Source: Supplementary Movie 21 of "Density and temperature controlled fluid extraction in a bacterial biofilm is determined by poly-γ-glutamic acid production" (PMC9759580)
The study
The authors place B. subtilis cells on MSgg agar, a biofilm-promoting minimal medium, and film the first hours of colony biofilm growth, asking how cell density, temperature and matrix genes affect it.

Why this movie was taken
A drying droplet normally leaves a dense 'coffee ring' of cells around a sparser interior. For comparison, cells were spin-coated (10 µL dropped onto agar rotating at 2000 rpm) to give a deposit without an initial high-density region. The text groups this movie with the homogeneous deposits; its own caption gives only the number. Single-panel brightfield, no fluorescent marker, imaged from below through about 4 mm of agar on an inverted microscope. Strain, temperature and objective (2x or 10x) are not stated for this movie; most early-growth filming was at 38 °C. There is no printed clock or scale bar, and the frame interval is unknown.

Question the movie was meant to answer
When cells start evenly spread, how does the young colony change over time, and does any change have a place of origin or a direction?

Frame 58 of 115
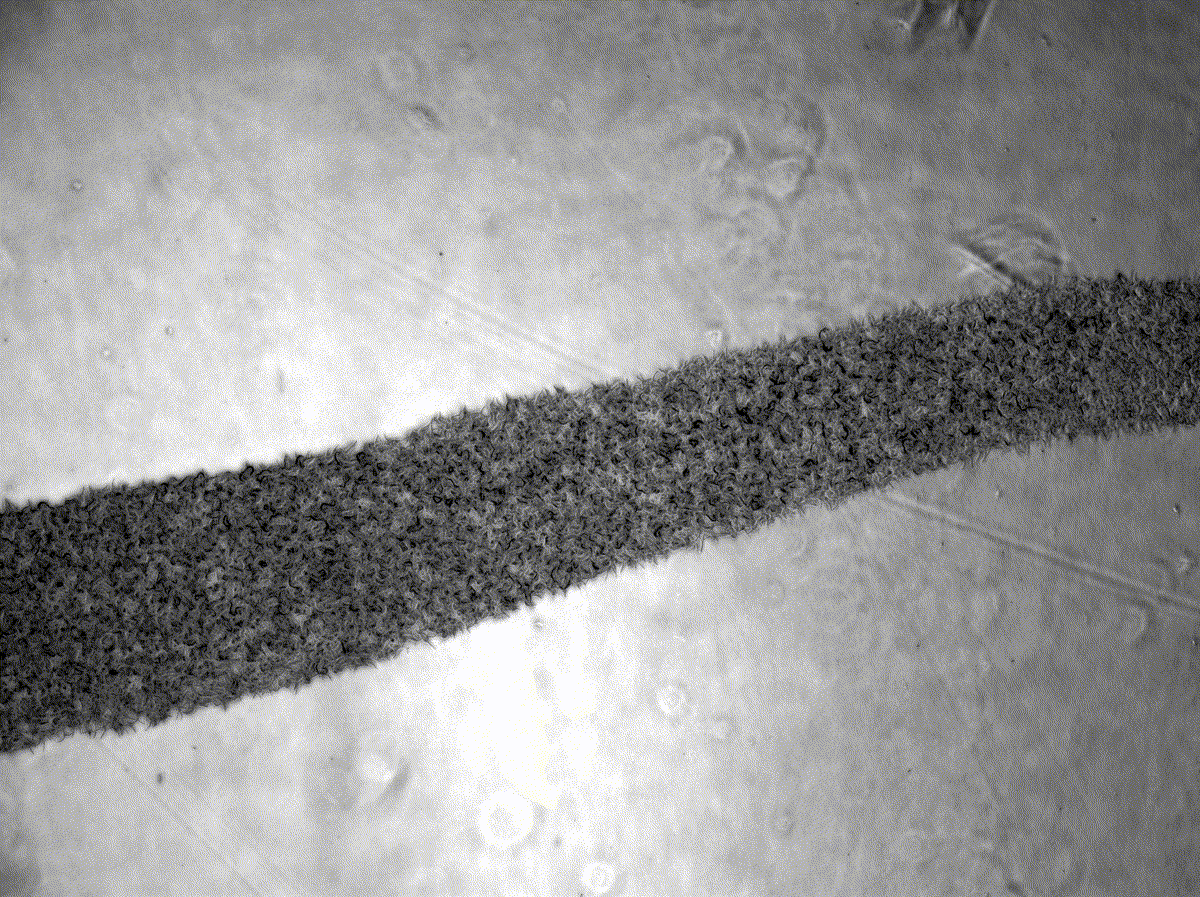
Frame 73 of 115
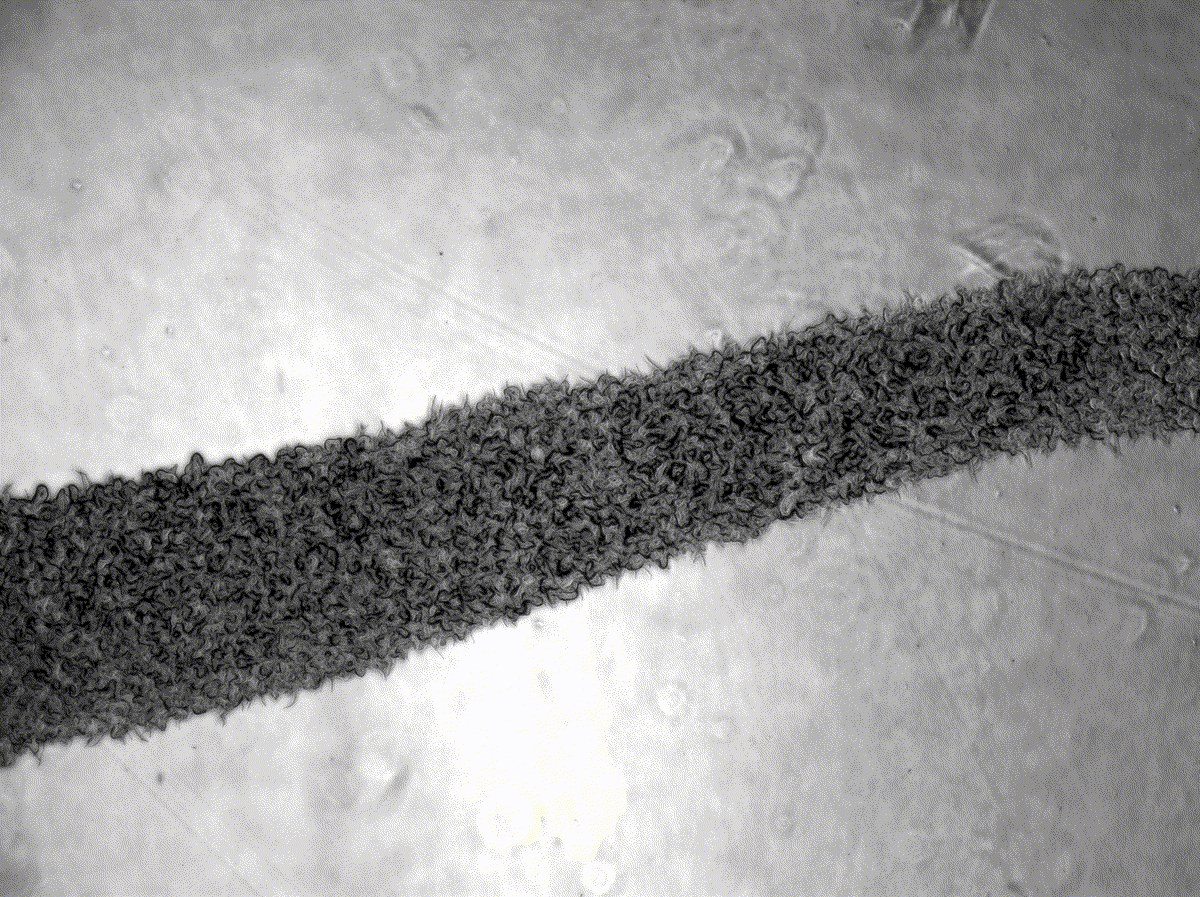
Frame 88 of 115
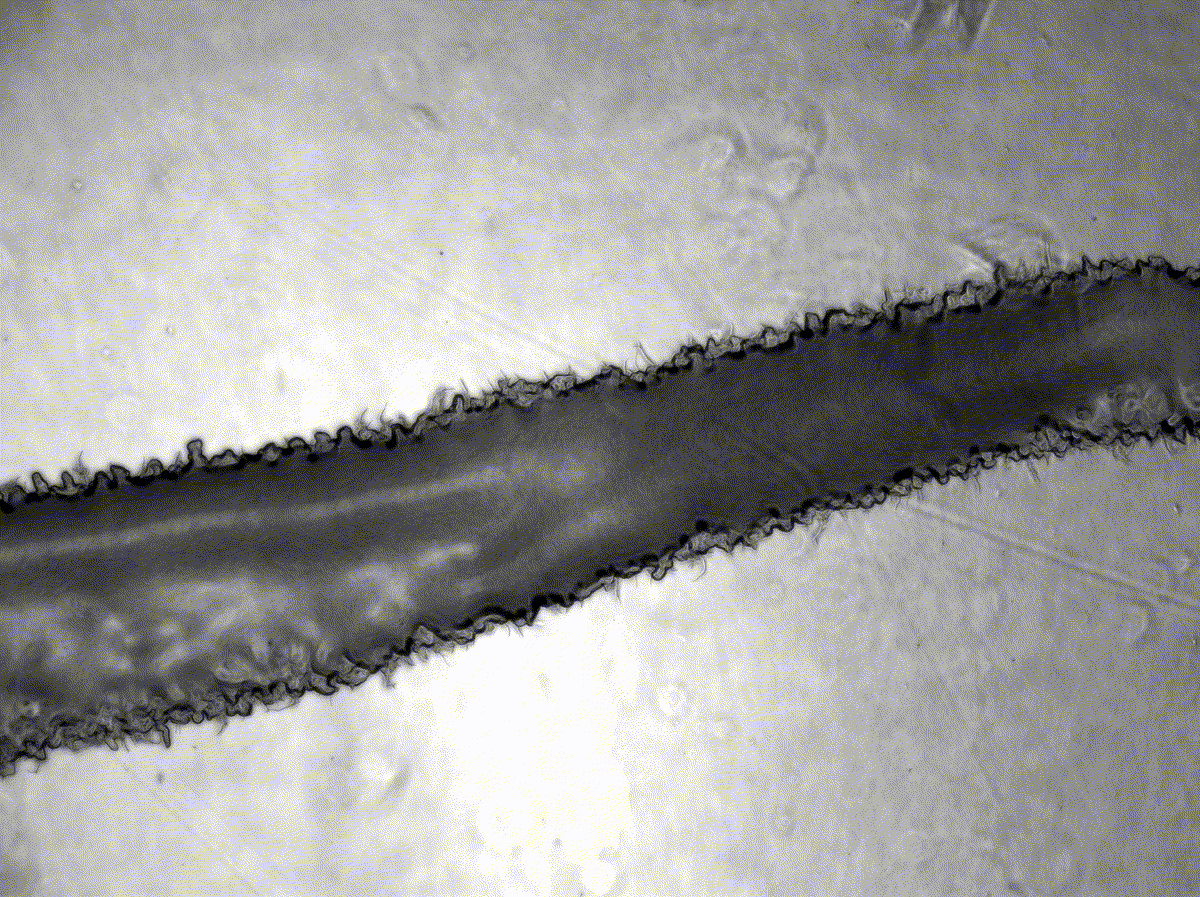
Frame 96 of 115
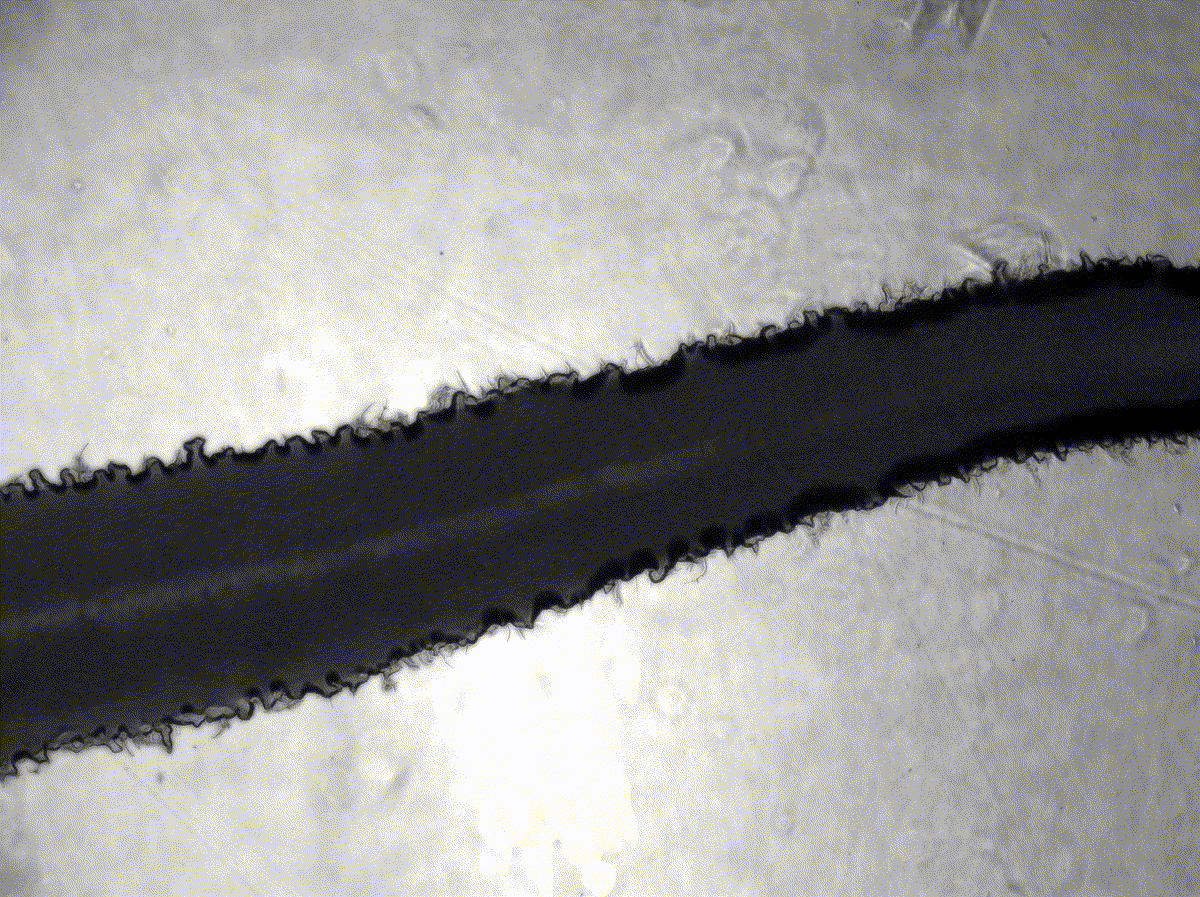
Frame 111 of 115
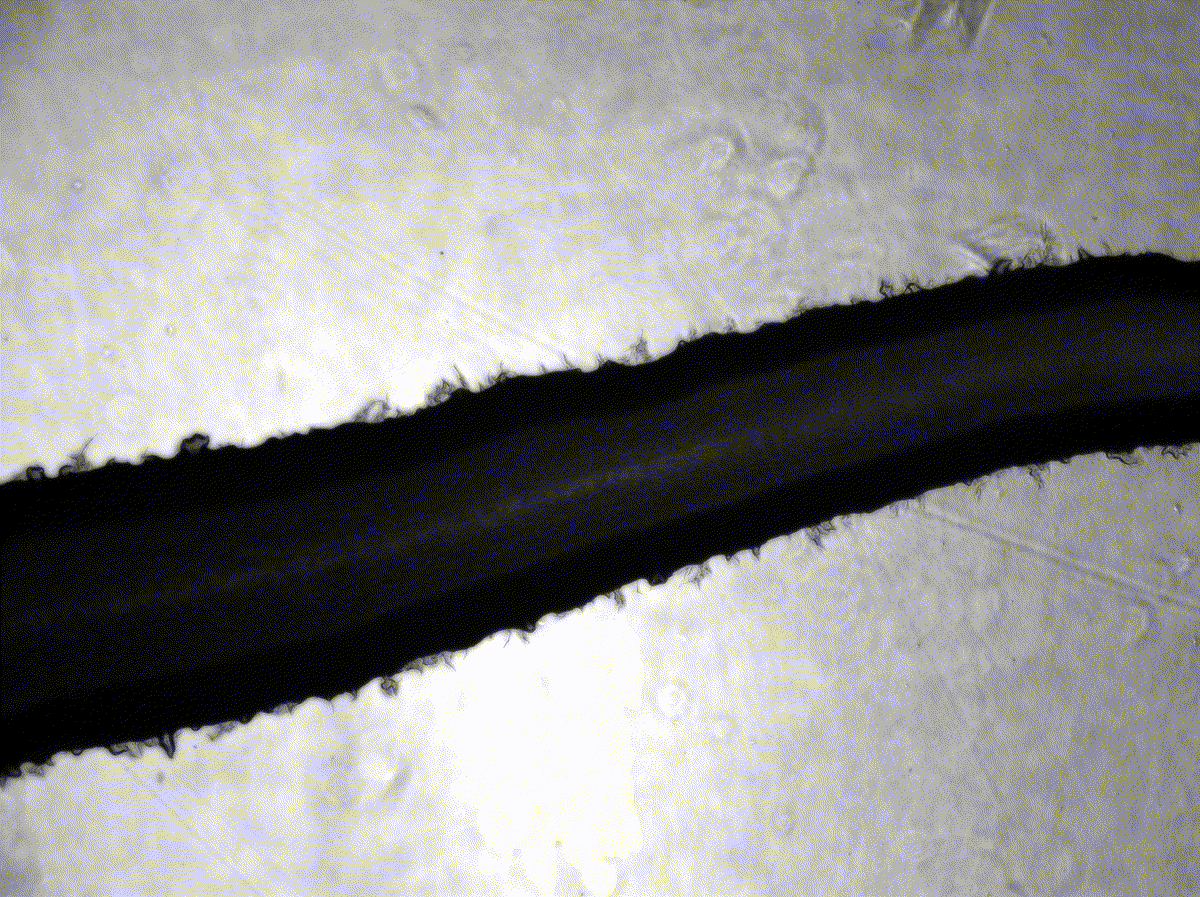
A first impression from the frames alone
An evenly seeded colony loses its chain texture nearly everywhere at once, without a dense edge to start it. Seen: bold strands persist to frame 75, are loosening along almost the whole band by 79, are broad swirls by 82 and are mostly smooth by 88, with no sharp front starting at a border. Growth before this took more than 70 frames, so the switch is abrupt. Inference: cells that began at similar density probably reach a shared threshold (local density, a secreted product or depletion) at similar times. A dense coffee ring is then not needed for the switch, only for giving it a starting place. Residual lags follow the sparse margin and the far tip. Chain separation, water uptake, surfactin levelling or thickening could each erase the texture.

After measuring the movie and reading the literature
Evenly seeded colony turns fluid almost everywhere together
In one film of evenly spread bacteria, the tangled-chain texture melted into a smooth layer across most of the colony within a few frames rather than as a wave from one edge, which is what the authors already say of this movie.

What could not be tested comes first. Founder density was not varied, the replicate (Movie 22) was not available, and the strain is not stated. So the shared threshold and its chemical cause are inferences; only the timing is seen, in one movie.

Evenly spread Bacillus subtilis grows for about 74 frames into a dark tangle of chains, then loses that texture quickly. Fine-texture energy falls from 0.228 at frame 74 to 0.104 at 82 and 0.034 at 88, while the agar background stays steady. Strands become bright swirls and then a smooth, darkening band with ragged margins.

The change is nearly synchronous. Of 165 interior patches, 150 lose half their texture within 3 frames of the median, and each takes about 5.7 frames to do so. The same measure finds a front where one is visible: in Movie 19, which has a dense rim, a rim-to-rim fit spans 13.5 frames, against 2.8 here, and only 46 of 126 patches fall within 3 frames. Movie 1 also shows, by eye, a dark zone moving in from its rim.

Several measurements limit this. The 15 late patches all lie in the lower-left margin or the right tip, and the finished smooth area spreads from right-centre. In Movie 19 the half away from the dense rim is itself nearly synchronous, 60 of 70 patches, so a plate-wide clock may contribute. Founder count correlates with earlier switching (rho -0.41), but only -0.12 with position controlled, and early cell cover has the wrong raw sign. Against along-band shifts, 2 of 29 do as well as the real alignment. The density-threshold reading is compatible with this movie, not shown by it. The outer edge does not stall at the switch as the paper's plateau would suggest, although my two edge measures disagree.

The best account is the authors': fluid drawn from the agar once cells are dense enough, through PGA. In droplet colonies the expansion plateau is lost in pgsB mutants and kept in srfAA mutants, which argues against surfactin levelling.

The paper already states the finding: a homogeneous deposit takes in fluid 'everywhere simultaneously, with no direction of propagation (Supplementary Movies 21, 22)', and it concludes that a critical cell density exists. None of the figures or supplement parts seen plots spin-coated timing. Only the timing map and the small lags add to it, so the finding is real but not new.

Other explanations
1. Shared clock or plate-wide signal (age, depletion, humidity) instead of local density: about 30% as a contributor. It gives synchrony, and the far half of Movie 19 is also nearly synchronous (60 of 70 patches). Against it as sole cause: the dense side of Movie 19 changes 10 or more frames earlier.
2. A front along the band: about 10% for onset. Half-loss slope along the band is only -0.06 frames per 1000 px (whole core) or -1.6 (x<1050). For a weak version: 20% times slope by -3.2 to -5.0 frames per 1000 px and the smooth area spreads from right-centre; this may be patches merging.
3. Chain separation or motility without fluid uptake: about 10%. Frame-to-frame correlation falls from 0.94 to 0.54, which fits motion but does not decide. The paper's motB cells show no vortices.
4. Surfactin levelling: about 5%. srfAA strains keep the expansion plateau and pgsB strains do not (Fig. 4a), but in droplets, not spin-coated deposits.
5. Focus, exposure or simple thickening: under 5%. Background is stable, margins stay sharp, and the interior brightens from 63 to 102 before it darkens.

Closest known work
Nearest: PMC9759580 (opened), the source: same movie, same observation, same threshold inference. Left as new: only a timing map with patch counts and two small late areas. 
PMC12934947 (passages read): PGA gives fluid, droplet-like colonies and EPS gels them; cites the source; no even-versus-ring seeding in the passages seen. 
PMC13524836 (passages read): osmotic swelling of PGA ejects cells locally in microfluidic biofilms. 
PMC9486643 (passages read): early NCIB 3610 colonies with coffee ring and chains; no such switch in the passages seen. 
PMC9122948 (search opening only): founder density and location shape strain competition.

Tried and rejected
Founder count as local timer: raw rho -0.35 to -0.41, partial -0.12; 2 of 29 shifts equal it. Not claimed. 
Edge plateau as an independent sign of fluid: the first tracker picked up background; two later ones disagree for frames 78-90 (width 1.21 px/frame, unchanged from 1.25 before; single edges already slowed to 0.25-0.54 from 0.7-1.0). Neither shows a full stall in frames 75-92, so the paper's plateau is not clearly seen at the switch; both slow after about 90-94. 
First colony mask missed the right end; replaced. Movie 19 in image axes with first-crossing was patchy; replaced by rotated strips. 
Speeds not computed: no frame interval or scale.

